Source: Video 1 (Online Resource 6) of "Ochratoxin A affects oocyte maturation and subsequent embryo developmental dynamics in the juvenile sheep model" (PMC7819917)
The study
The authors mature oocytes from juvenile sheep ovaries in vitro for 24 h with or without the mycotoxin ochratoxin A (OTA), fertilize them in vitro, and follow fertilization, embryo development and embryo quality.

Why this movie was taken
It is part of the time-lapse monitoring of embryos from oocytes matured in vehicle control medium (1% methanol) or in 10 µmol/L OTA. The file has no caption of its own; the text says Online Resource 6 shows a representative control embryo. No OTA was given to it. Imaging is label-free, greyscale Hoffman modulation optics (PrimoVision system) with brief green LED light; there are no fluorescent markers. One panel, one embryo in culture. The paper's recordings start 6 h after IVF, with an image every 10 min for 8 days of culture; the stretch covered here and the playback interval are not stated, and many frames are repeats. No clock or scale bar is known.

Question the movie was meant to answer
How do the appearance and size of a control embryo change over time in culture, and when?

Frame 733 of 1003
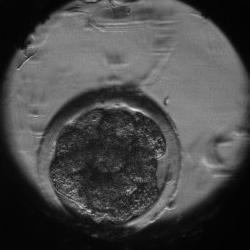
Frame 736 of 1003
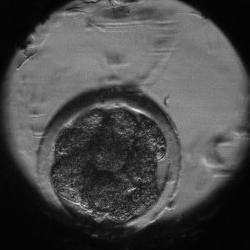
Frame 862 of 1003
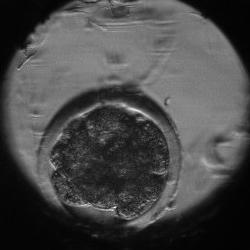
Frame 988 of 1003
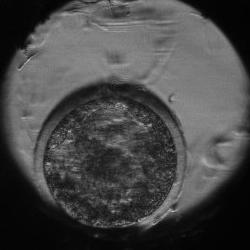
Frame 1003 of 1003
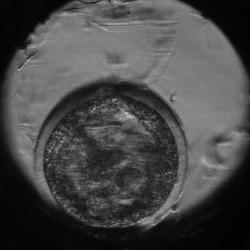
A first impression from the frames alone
A control blastocyst collapses repeatedly yet grows overall. Seen: smooth filling against the zona is followed by abrupt shrinkage near 923, 955 and 995, with another contraction at 967–971. The notches and the fluid gap under the zona return each time (clear at 974), and each major peak is larger than the last (about 6%, 11% and 16% wider than the morula). Known: tight junctions and ion-driven water inflow inflate a blastocoel, and collapse happens in other mammals. Inferred: the epithelium ruptures or opens under pressure and reseals. Leakage at immature junctions, trophectoderm contraction and mitotic rounding all fit. The background does not mention pulsing, and this embryo is the untreated reference, so size or stage read from a single time point could mislead.

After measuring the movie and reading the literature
Control sheep blastocyst repeatedly shrinks and refills
One control sheep embryo swells against its shell, suddenly shrinks and refills several times while growing overall, as the source paper already reports, although its four largest shrinkages measure roughly 20–30% of volume rather than the paper's stated limit of 10%.

What could not be tested comes first: there is no 3D volume, no second control movie and no label for membrane, actin or fluid. The cause of the shrinking is therefore open, and every number comes from one control embryo in one plane.

As a blastocyst fills with fluid it presses on its shell, the zona. Here the filling is not steady. The diameter climbs slowly, then falls sharply at 921–923, 953–955, 967–971 and 993–995. A bright gap and surface notches reappear under the zona, and the embryo refills. The large peaks stand about 6%, 10% and 16% above the earlier embryo, as the first reader said; a smaller peak at 963 breaks the rising series.

This is not a focus or stage artefact. A fixed landmark moves by no more than 0.05 px and static lines stay straight while the embryo edge steps inwards. The outer edge of the zona moves out before the drop at 955 and springs back with it, so the zona was under outward load. That fits a pressurised cavity losing fluid. A tear, opened junctions, cell rounding at division and active contraction all remain possible.

The paper already reports this. It says control blastocysts made about 20 regular small contractions and shows one in Fig 6, citing this movie. The OTA movie has the same sawtooth but deeper: two of two measured events lose about 52% and 65% of volume. Human studies describe similar cycles and suggested leak routes.

One number does not match. The paper puts control contractions at no more than 10% of volume. In 4 of 4 chosen events the tracked drop is above 10% in all 24 settings, with medians of 20–29%, and hand ellipses give 21–31%. These are the largest events. Of nine drops measured, five clearly exceed 10%, three are 3–7% and one is borderline. The drop at 953–955 is 17% if the partial rebound at 957 is used, and tracking at 969–973 is unstable. A by-eye reading of the paper's own Fig 6, panels 1c and 1d, gives about 7% in width, or 19% in volume if spherical. The authors' figure would fit diameter rather than volume.

No control event reaches the 50% used to define collapse, so the paper's split between control and OTA stands. Some human definitions, with cut-offs near 10–20%, could call this control a collapsing embryo. In sum, the observation is confirmed, the mechanism is untested, and the finding is in the source paper; the size mismatch is a small point to ask the authors about.

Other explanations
1) Focus, magnification or stage artefact: against, landmark shift ≤0.05 px and static lines straight while the edge steps in; the per-frame focal plane is not known; under 2%. 
2) Rotation or shape change without volume loss: against, width and height both fall and the zona recoils; for, single plane with no 3D test, and part of the 955 drop recovers by 957; about 5% as the main cause. 
3) Active contraction versus passive rupture versus leak at cell rounding: all fit; not separable without a membrane, actin or tracer label and an inhibitor. 
4) Degeneration: against, it refills every time and is near its largest at the end; about 3%. 
5) Effect of 1% methanol or light: no vehicle-free or unilluminated embryo; cannot be excluded.

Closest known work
PMC7819917 (opened): the same movie and phenomenon; what is left is only the size mismatch (≤10% stated; about 20–30% in 4 of 4 chosen events here). 
PMC6993166 (passages read): human contractions graded by percent area lost, attributed to fluid leaving through weak tight junctions; cites weak (<20%) contractions in mice; species differs. 
PMC10546075 (passages read): review of human collapse; definitions range from 50% loss to an embryo:zona area ratio ≤90%; mechanism called unclear. 
PMC11247853 (passages read): human expansion 'with oscillations', possible leakage at cell rounding. 
PMC6993169 (abstract only): collapse as >50% volume loss. 
PMC9007056 (opened): sheep time-lapse; search terms matched only its references.

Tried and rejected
Two radial-path texture outlines jumped to the zona or bright debris at lower right; discarded on viewing overlays. A texture mask on the OTA movie traced the zona, not the embryo; embryo volume there is from hand ellipses. Zona tracker failed at 991–993 and 1001–1003. A single-setting spike at 973 (123.2 px) was a tracking error: the 24-setting median is 116.9. Frames were not matched to Fig 6 by computation, only by eye. PMC6912163 and PMC8000546 gave no match for collapse.

